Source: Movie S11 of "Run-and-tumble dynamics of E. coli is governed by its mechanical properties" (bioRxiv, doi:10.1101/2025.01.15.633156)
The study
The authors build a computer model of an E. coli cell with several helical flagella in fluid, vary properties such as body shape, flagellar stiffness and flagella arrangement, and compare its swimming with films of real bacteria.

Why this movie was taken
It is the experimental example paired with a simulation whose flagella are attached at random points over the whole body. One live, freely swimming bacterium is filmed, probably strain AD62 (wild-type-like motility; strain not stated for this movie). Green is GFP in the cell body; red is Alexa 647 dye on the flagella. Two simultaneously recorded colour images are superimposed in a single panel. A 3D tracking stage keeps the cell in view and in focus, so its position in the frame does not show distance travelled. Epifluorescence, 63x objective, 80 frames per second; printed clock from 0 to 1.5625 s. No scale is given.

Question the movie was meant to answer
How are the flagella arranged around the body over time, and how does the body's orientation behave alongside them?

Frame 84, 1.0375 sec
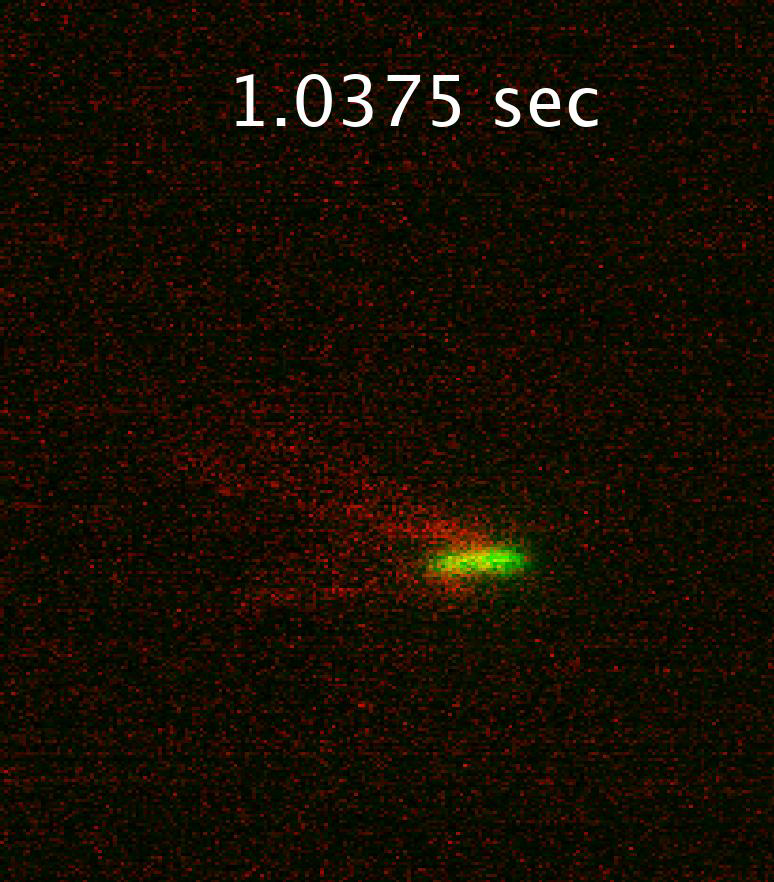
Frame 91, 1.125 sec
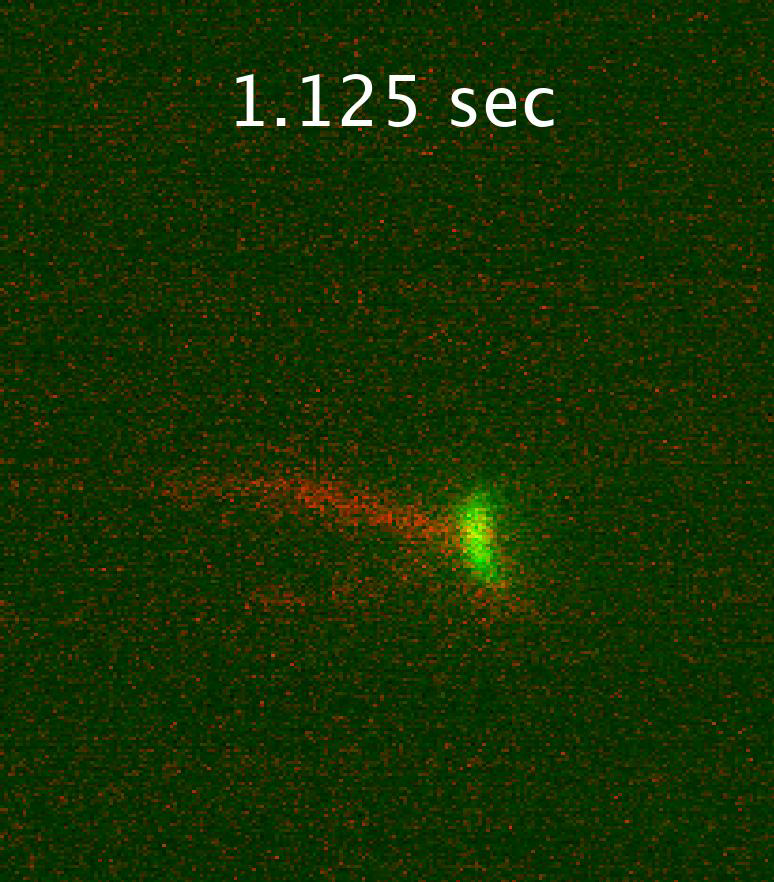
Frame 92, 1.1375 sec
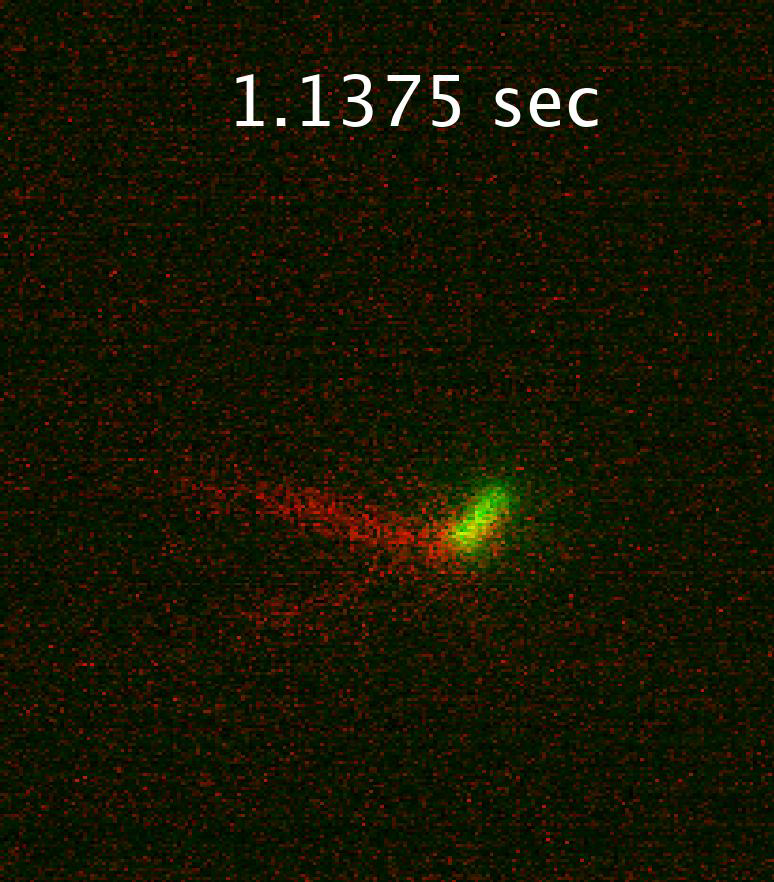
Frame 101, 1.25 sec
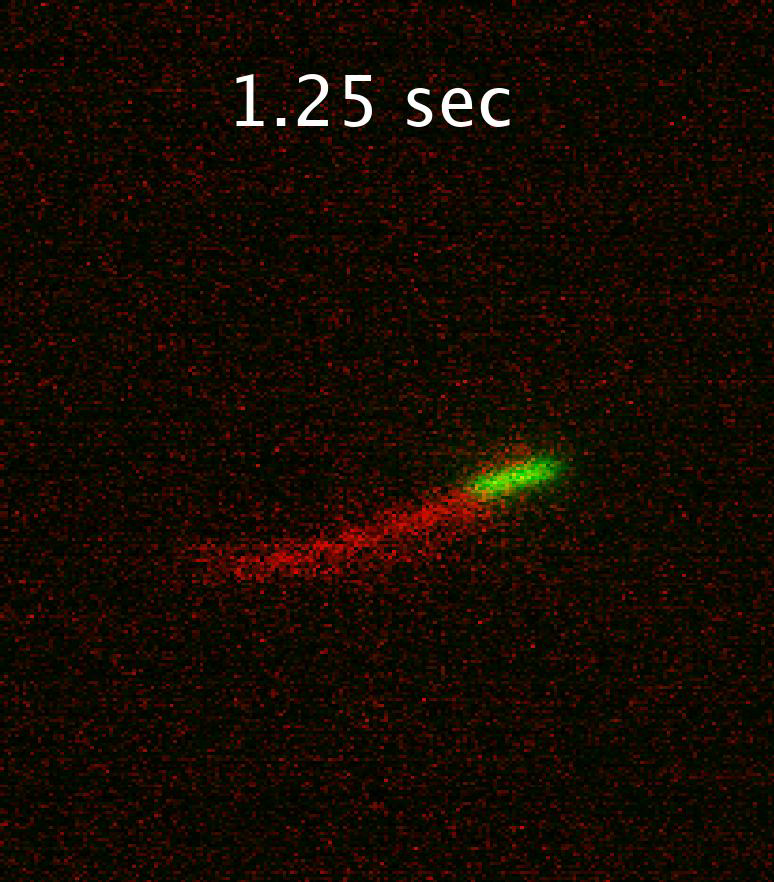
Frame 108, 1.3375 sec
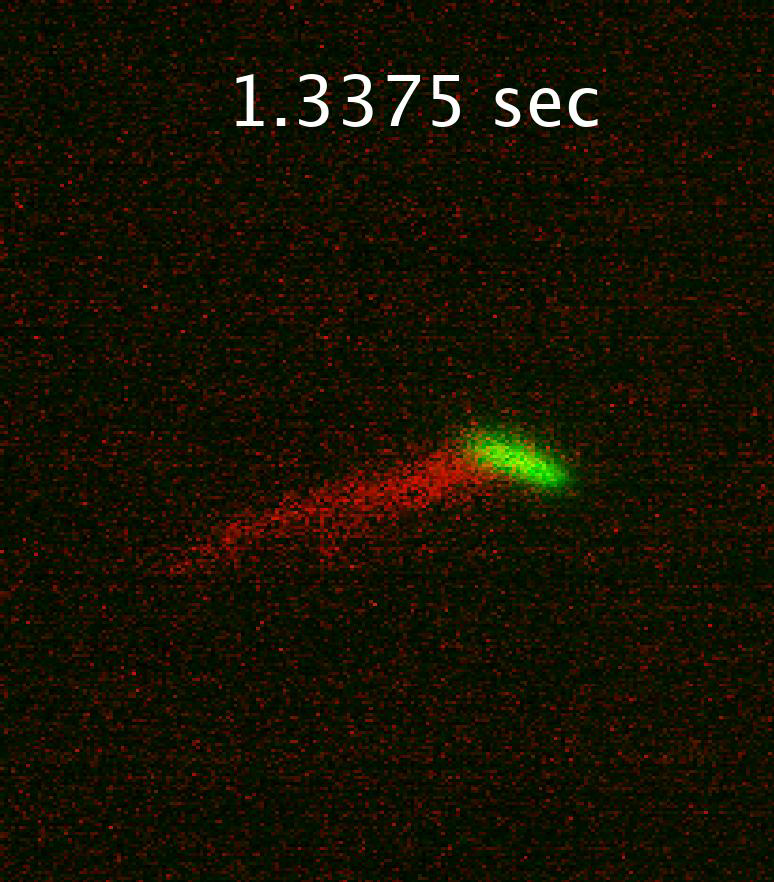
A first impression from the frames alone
The body may somersault during the split, so that the former front pole becomes the rear pole that holds the new bundle. Seen: the projected body axis goes from oblique (frame 90) to almost crosswise (91), oblique with the opposite slope (92), then shallow (93). Treated as an undirected axis, these postures fit one steady turn in a single sense, with steps of roughly 30-55 degrees per frame and no single jump of 120-130 degrees. At frame 90 the fainter flagellar group leads toward the front end, and at frame 91 flagellar signal extends past that end. At frames 92-93 the groups meet at the end that this turn would carry to the rear. The new bundle then lies near the fainter group's course. Established: E. coli can swim with either pole leading. Inference: a pole swap would explain the fast flip, the front-pole signal and the new heading together. Note 16 kept the swap as an alternative but did not link it to the junction or the later bundle direction. The poles look identical here and motion in depth is hidden.

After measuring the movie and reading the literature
Bacterium's body turns crosswise; lasting pole swap unproven
In one filmed E. coli cell the body swung past crosswise while its flagella split and regrouped, but a second similar swing follows and the tests disagree, so the film cannot show whether the former front end became the rear.

The test that would settle this, a pole marker or faster 3D film, cannot be run on these data, and the indirect tests disagree.

An E. coli cell tumbles when some flagella leave the bundle, then bundles again. The first reader proposed that in one split the body somersaulted, so the old front pole ended at the rear holding the new bundle.

The postures are real in this one event. A rod fitted to the green body gives -13, -17, -37, -82, -130, -159 and -176 degrees for frames 88-94 if read as one clockwise turn. The other route between frames 91 and 92 is a 132-degree swing. Red signal past the former front end at frames 90-91 is over ten noise SDs. If exposure filled most of the frame, blur favours the direct turn; run frames lean weakly that way.

A lasting swap does not follow. The axis passes crosswise again over frames 95-102, and the same rule then gives two swaps, which cancel. The smoothest 3D path favours a swap for 88-94 but the same pole for 88-102.

My own preferred answer, no lasting swap, also has evidence against it. Starting before the nearly end-on view at frame 87, paths over 82-102 tie, and 84-102 favours a swap by one of two scores in essentially all jittered tracks. The path method fails on some synthetic wobbles, naming the wrong pole in up to 93% of trials. The brighter GFP end and the flagellar junction both stay on the left through the turn. That argues against two direct half-turns and for a swing-back, although the GFP cue is weak and changes with tilt or focus. Swing-back blur was not tested at frames 97-98.

Body excursions past crosswise during unbundling occur in 2 of 2 other experimental movies opened, S1 and S10, where poles are also unmarked. Movie S14 is not another example: 6 of 6 frames compared are identical to S11. Its caption calls the event a tumble with two reverted flagella, and Fig. 10b shows it so. The captions and passages read mention strong wobbling and poorly controlled tumbles, not poles.

I put no lasting swap at about 75% (turn and return 40%, swing-back 35%), the reader's swap at 15% and a swap elsewhere at 10%; these are judgements, not measurements. Head-to-tail changes with flagella-driven body rotation are reported in jammed swarm cells, so a true swap would extend a known kind to free swimming.

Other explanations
B. Swing-back at 91-92, same pole leading (about 35%). For: GFP-bright end and flagellar junction both stay left; run wobble has a period of about 3.3 frames, so fast swings occur. Against: about 62 deg in 3D in one frame in the lowest-cost path; worse blur fit if exposure is long.
C. Lasting swap at 90-93, the reader's claim (about 15%). For: path over 88-94 alone (1.03 v 1.99; swap preferred in 1.00 of 200 jittered tracks), blur test, red at the former front end, junction afterwards at the end the turn would carry rearward. Against: 94-102 alone prefers a second swap equally strongly (1.00 of 200); 84-94 does not support a swap (0.39 and 0.00); GFP-end cue. Requires swing-back, not a turn, at 96-98.
D. Swap elsewhere, such as end-on frames 86-88, alone or combined (about 10%). For: GFP-end cue changes side there; 84-102 path scores. Against: the cue also follows tilt or focus; 84-94 path favours none by acceleration.
E. Noise, splice or repeated frames: none found in the window.

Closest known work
Nearest: PMC7326100 (passages opened): E. coli reversals with head-to-tail change, some with flagella rolling aside and pushing the body to rotate about its pinned head. Same: flagella-driven body turning with possible head-tail change. Differs: cheY deletion, jammed swarm cells, no motor switching. Left as new, if true: such a turn in a freely swimming cell during a tumble, which this film does not establish.
PMC7522084 (passages opened): forward-backward swimming in ATCC10798; W3110 escapes surfaces by 180 deg reversals without turning the body. 
PMC8291660 (passages opened): model in which most tumble reorientation happens during rebundling; spherical body, no poles. 
PMC12173490 (passages opened): published version of the source. 
PMC1855780 (Darnton 2007): tried, not available. Berg and Turner 1995, either end forward: background knowledge, searched for but not found or opened.

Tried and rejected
GFP end asymmetry as a natural pole marker: weak, changes with tilt or focus. Motion blur as proof of path: exposure time unknown. Smoothest 3D path as proof of pole: the answer flips with the window and score, and on synthetic wobble with fixed attachment it named the wrong pole in up to 93% of trials; 59 of 63 steady-turn look-alikes were wrong for one case (cone 65, period 6, tilt 25), but 2-6 of 42-75 for cone 80, periods 12-15. Those synthetic cases tested 7-frame windows, not the full double turn. S14 as a replicate: same footage. S9 as a control: a 57 deg step near end-on views leaves its pole track uncertain. A check gave no output; a smaller version ran as a check.

